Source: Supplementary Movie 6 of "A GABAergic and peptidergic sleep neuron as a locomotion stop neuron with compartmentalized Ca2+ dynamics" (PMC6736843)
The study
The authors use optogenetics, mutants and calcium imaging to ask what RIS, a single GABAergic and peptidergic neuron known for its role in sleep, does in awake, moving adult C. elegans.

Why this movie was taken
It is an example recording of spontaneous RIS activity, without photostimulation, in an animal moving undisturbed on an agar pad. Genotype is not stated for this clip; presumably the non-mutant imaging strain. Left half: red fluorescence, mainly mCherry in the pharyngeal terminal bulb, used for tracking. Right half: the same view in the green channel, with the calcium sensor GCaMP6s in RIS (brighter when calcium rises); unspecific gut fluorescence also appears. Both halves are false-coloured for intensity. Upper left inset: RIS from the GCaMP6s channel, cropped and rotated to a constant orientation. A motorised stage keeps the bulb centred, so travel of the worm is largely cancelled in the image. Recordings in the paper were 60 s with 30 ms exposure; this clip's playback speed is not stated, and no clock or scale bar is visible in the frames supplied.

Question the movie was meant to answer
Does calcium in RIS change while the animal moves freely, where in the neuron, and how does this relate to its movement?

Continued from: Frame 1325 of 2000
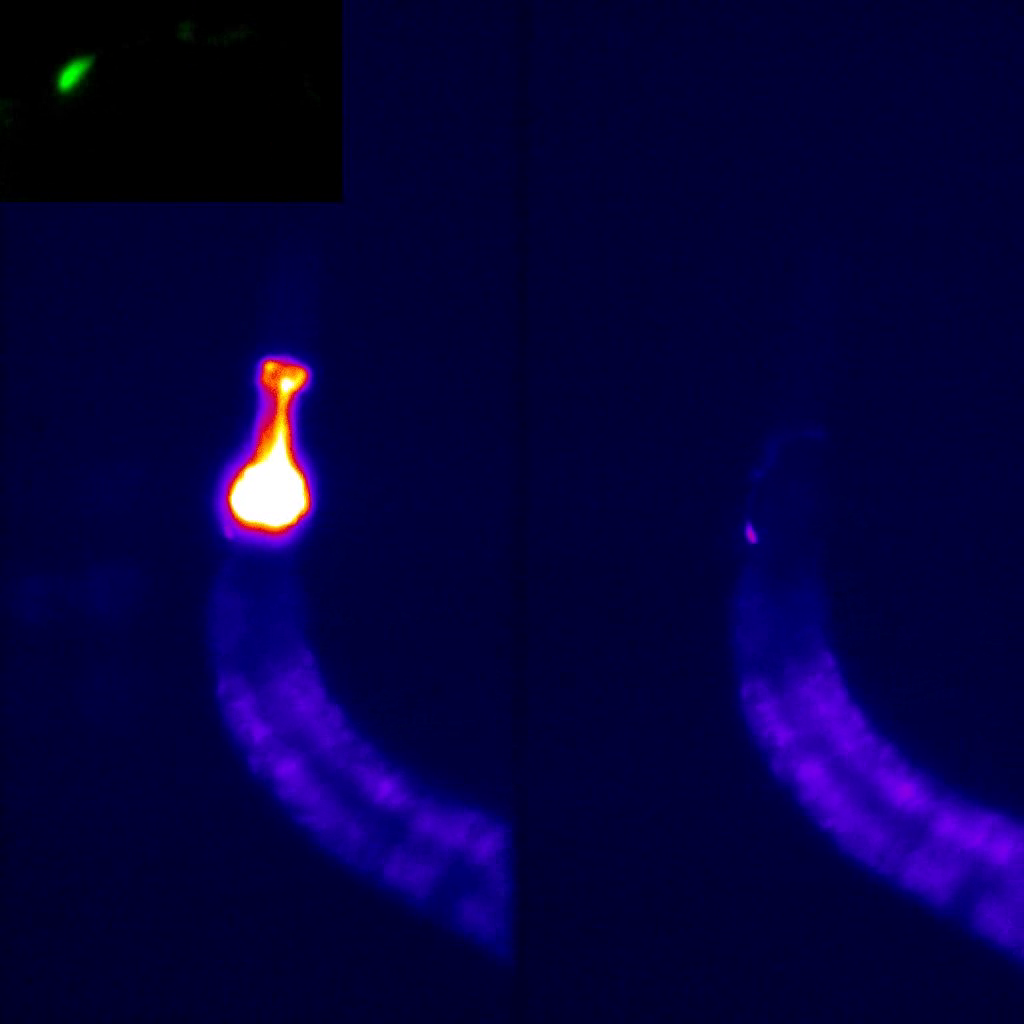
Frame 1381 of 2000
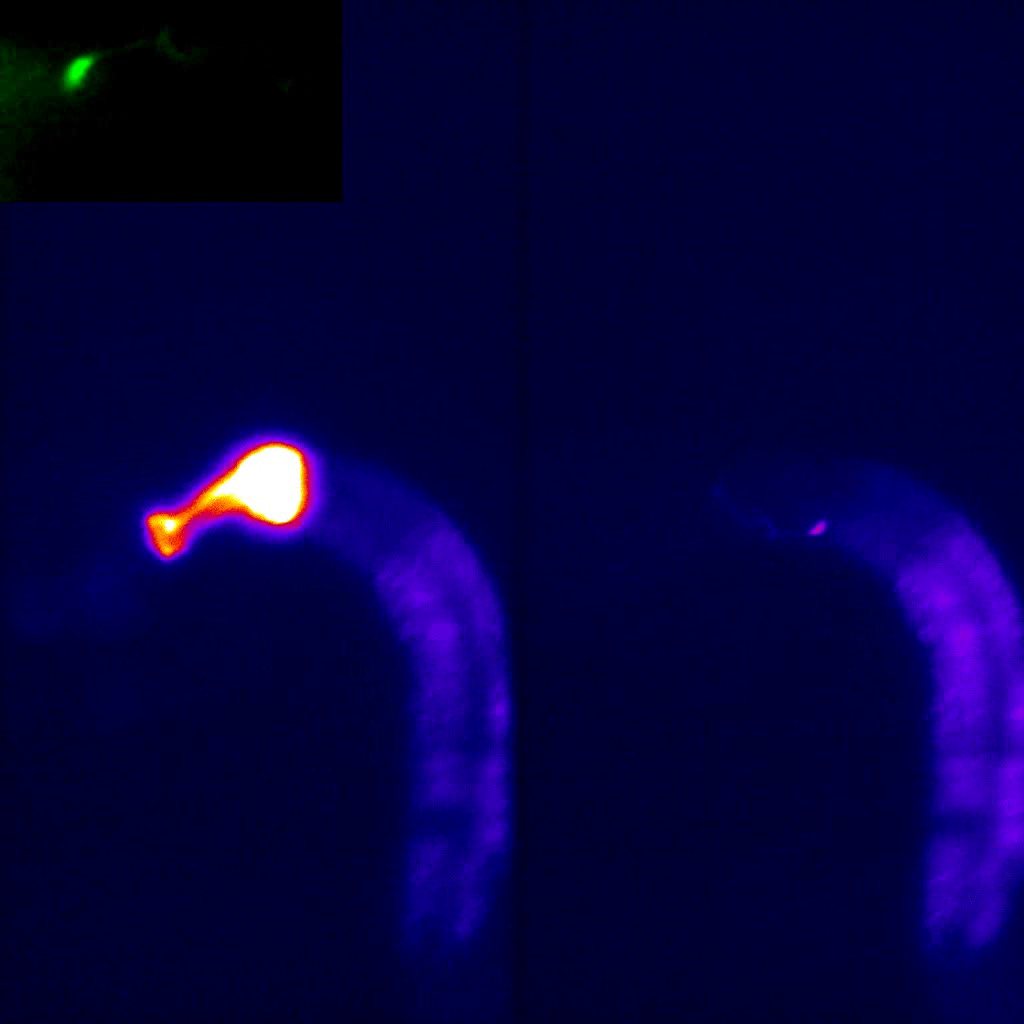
RIS stays quiet as the animal bends back toward the side carrying its soma, completing roughly one undulation cycle without a calcium transient. The new bend begins in the head, turns the isthmus and terminal bulb, then reaches the anterior intestine while the old opposite bend is displaced rearward, so forward crawling appears to continue. The RIS soma is known to lie ventrally, so this is probably a ventral bend. In other work, cholinergic motor neurons contract one side while also driving GABAergic D-type neurons that relax the opposite body muscles.

RIS moves from the outside to the inside of the curve, yet its soma changes mainly in orientation and its ring process stays faint. The small hook of process becomes visible again in this bend, supporting the earlier view that its visibility depends on angle or focus. RIS activation therefore appears to need input beyond ordinary bending, probably from circuits not engaged in this smooth stretch. Slight brightening behind the soma reflects gut fluorescence coming closer, not neuronal calcium.

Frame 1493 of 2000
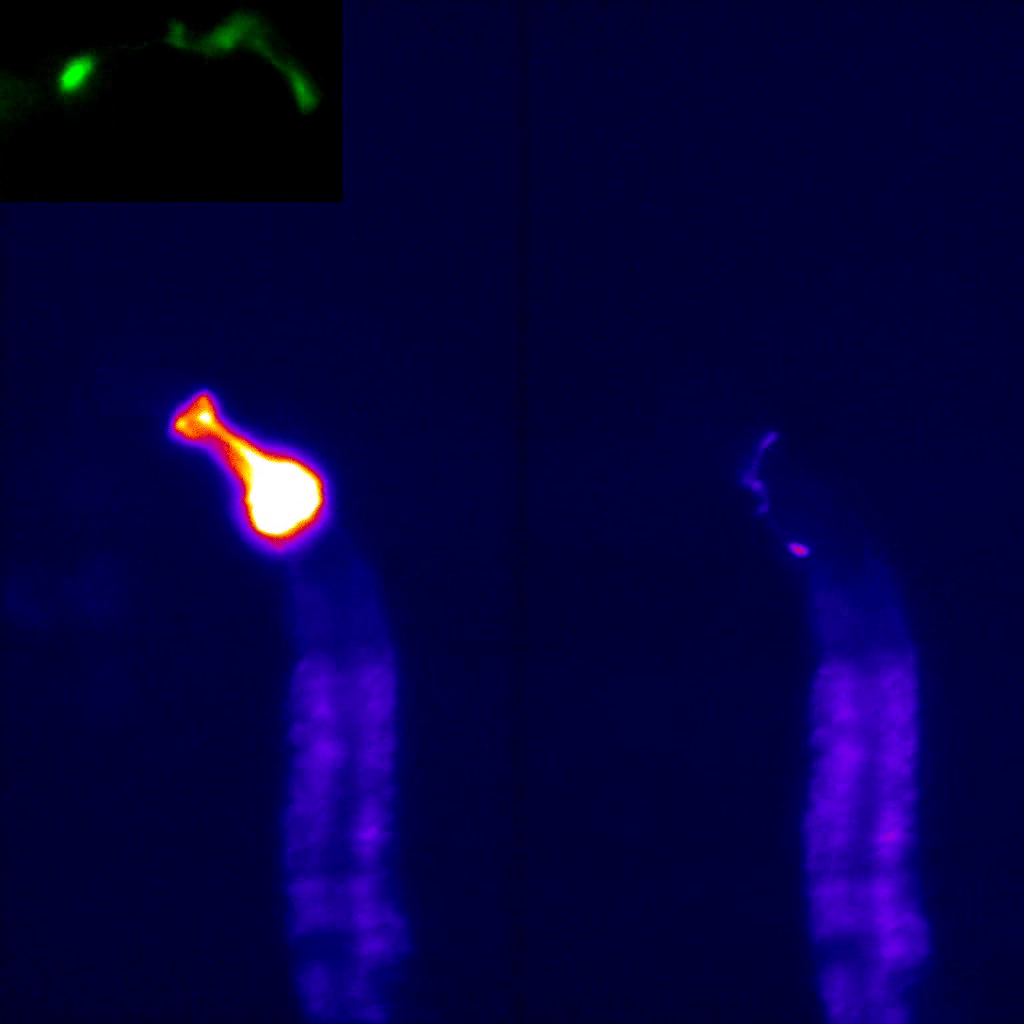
RIS breaks its quiet spell with a large calcium transient in the nerve-ring process as the animal halts and then backs up. Earlier in the interval the animal also stops and reverses for about half a second (if frames are 30 ms apart): the bend at the anterior intestine slides forward again, retracing the track. RIS stays dim throughout that first reversal; only the side branch becomes a little clearer, as it also was in the same posture before. RIS activation is therefore not needed for every reversal.

The animal then moves forward, stops again, and at that stop the process brightens abruptly out to its far tip. It holds almost the same shape for about half a second while calcium climbs, which rules out posture as the cause. It then reverses, passing back through earlier postures in order, with the process still bright. The soma rises by about a third, the side branch modestly and more slowly, and the link between soma and process only faintly, so calcium again appears to enter mainly in the ring.

Probably, circuits that end forward movement depolarise the process, and RIS then releases inhibitory transmitter that helps hold the pause. Work in larvae suggests that RIS is activated where forward and reverse circuits overlap, through PVC and RIM (PMC7053779). Stop and rise start almost together, so the order does not show cause.

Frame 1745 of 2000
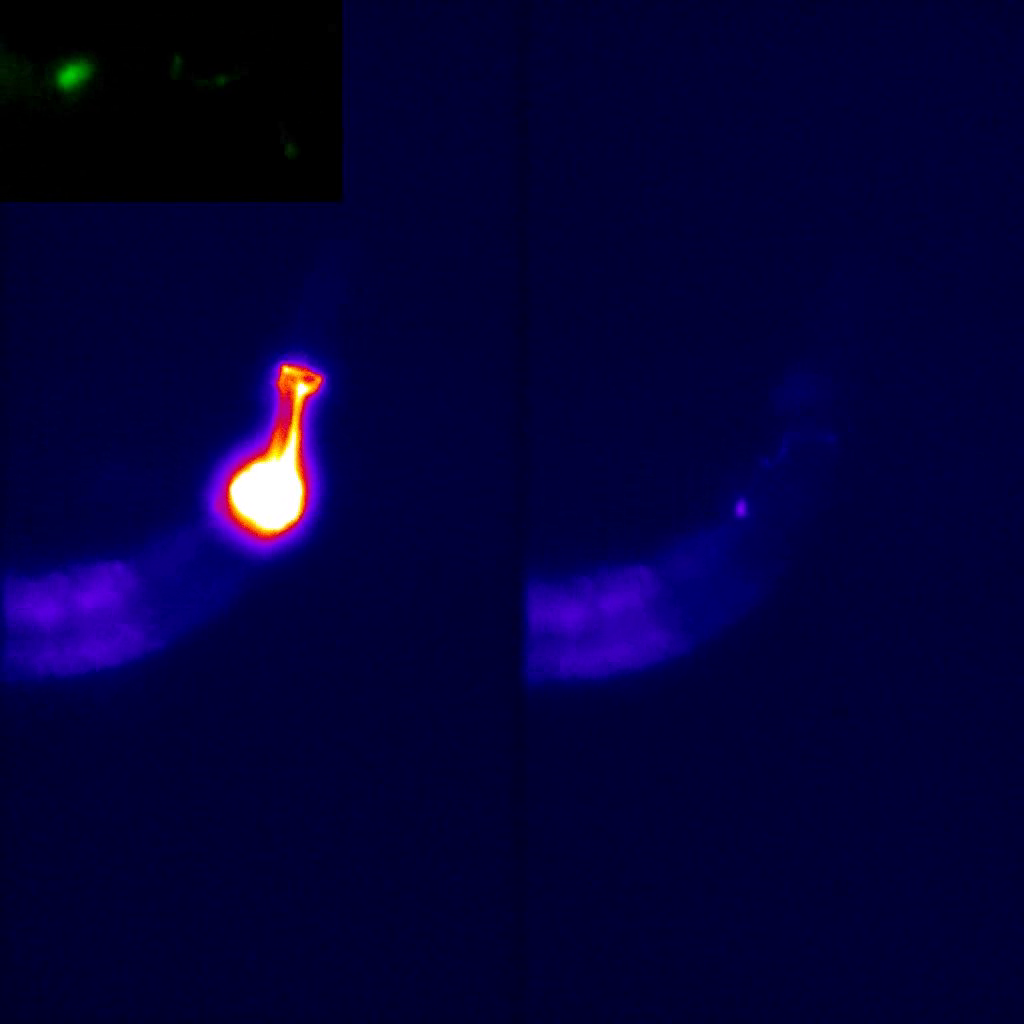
RIS lets its large calcium transient decay while the animal finishes its reversal, pauses and resumes forward crawling. For about half a second (if frames are 30 ms apart) the body goes on retracing earlier postures; it then stays still for a similar time before a deep bend starts at the head. The nerve-ring process loses half its signal within about a second, then fades more slowly until only faint, separate spots remain. The soma also dims, by about a third, but this continues a longer decline that may include focus or bleaching; the ring carries most of the change. Fading continues whether the soma side is outside or inside the bend, which weakens posture as the cause.

Bends now form at the head, turn the neck and shift back along the intestine while opposite bends follow. The first is deep enough to bring a more posterior stretch of body back into view, perhaps a reorienting turn of the kind that often follows a reversal.

Forward waves return while the process still holds about a third of its peak signal. Probably, excitatory drive to RIS has ended and its inhibition of the locomotor circuits is waning, with the remaining signal partly slow calcium clearance and GCaMP6s unbinding. Alternatively, RIS may simply follow the switch back to forward movement rather than permit it.

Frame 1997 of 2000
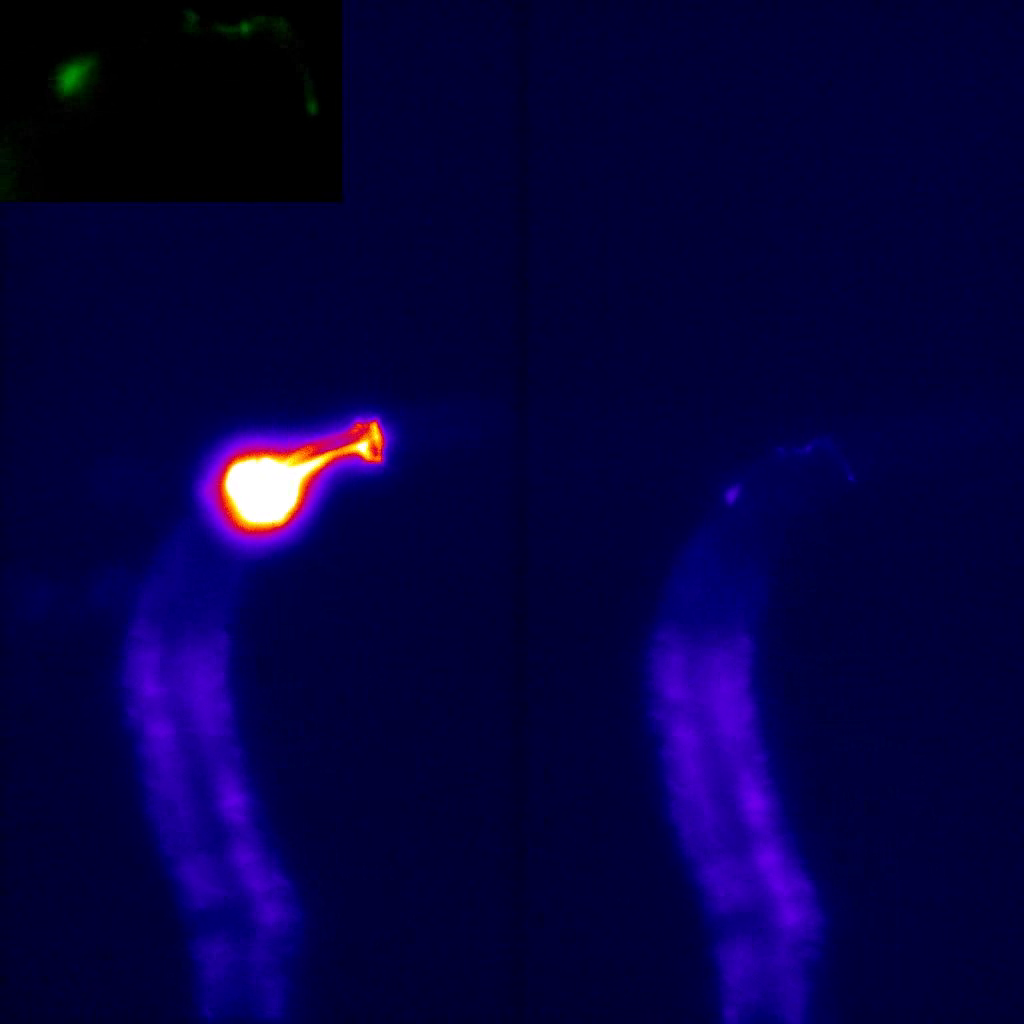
RIS fires another large calcium transient, this time with a stop that is not followed by a reversal. The nerve-ring process first dims almost to invisibility, then brightens in two steps, a small one and a much larger one out to its far tip, and fades slowly, ending above baseline. The soma rises by about two fifths, far less than the process, and the side branch brightens modestly. Head, neck and anterior intestine hold almost the same shape for about a second and a half (if frames are 30 ms apart), starting as the first small rise appears, so posture cannot explain the transient.

The head then bends toward the soma side, and that bend passes back along the intestine before the head swings to the opposite side. Forward propulsion therefore returns while ring calcium is still elevated, so full recovery to baseline is not required.

Probably, brief excitatory input to the ring opens local calcium channels, and any transmitter release that holds the animal still ends before GCaMP6s signal does. Across this movie, RIS acts intermittently in wakefulness, mainly in its process. Each of its six clear transients begins as forward movement slows or stops, two are followed by a reversal and four are not; causation needs manipulation.

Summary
RIS is an inhibitory interneuron whose soma lies beside the terminal bulb and whose process, after giving off a short side branch, runs into the nerve ring, where it exchanges signals with locomotor circuits. In this awake animal it was mostly quiet, with six clear calcium transients concentrated in the nerve-ring process. If frames are consecutive 30 ms exposures, the clip lasts about 60 s and the rises began near frames 105 (3 s), 430 (13 s), 717 (22 s), 1015 (30 s), 1451 (44 s) and 1833 (55 s). Four were large; the third and fourth reached roughly half the first. Each rose in about half a second or less and lost half its signal in one to two seconds. Between them, forward waves passed along the body with the process faint. Probably, synaptic input opens calcium channels in the ring, and released GABA or FLP-11 briefly inhibits locomotion; neither input nor release was measured.

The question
RIS calcium clearly changes during free movement, and mainly in the nerve-ring process. The soma rose by a tenth to two fifths or, at the third transient, not at all; its slow dimming in the second half may be focus or bleaching. The stage hides travel, but the passage of bends along the body shows direction and pauses. All six rises began as forward waves slowed or stopped, and body movement in the second after onset was about 60% of its average, less than nearly all time-shifted comparisons. The first was a near stop, the third and fourth a slowing, the sixth a stop of about 1.5 s; the second and fifth were stops followed by reversals. The link is not one-to-one: a pause near frame 600 and a brief reversal near frame 1415 had no transient. Slowing and calcium started almost together, so causation is untested here.

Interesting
First, the ring changed far more than the soma, and the side branch rose less and more slowly. RIS may have a locally excitable ring compartment. I am moderately sure, since a thin neurite shows proportional changes more easily; ratiometric volumetric imaging and calcium-channel mutants would test it. The authors' companion clip labels branch activity as going with reversals and ring activity alone with stops; here the branch brightened with and without reversals, so this clip does not settle that.

Second, forward waves resumed while ring calcium was still elevated. Inhibition may end before calcium clears, or RIS may only follow the motor switch. I am fairly sure of the overlap, less of its meaning; stage coordinates, a faster sensor and timed RIS silencing would separate these.

Third, RIS did not follow bend side or every undulation, and its transients varied in size, with slowing at the smaller ones and stops at the larger. RIS may give graded responses to transitions out of forward movement, perhaps where forward and reverse circuits overlap, as proposed from larvae (PMC7053779). I am fairly sure about bending, unsure about grading from six events; many recordings aligned to velocity, with a calcium-insensitive reference in RIS, would test both.

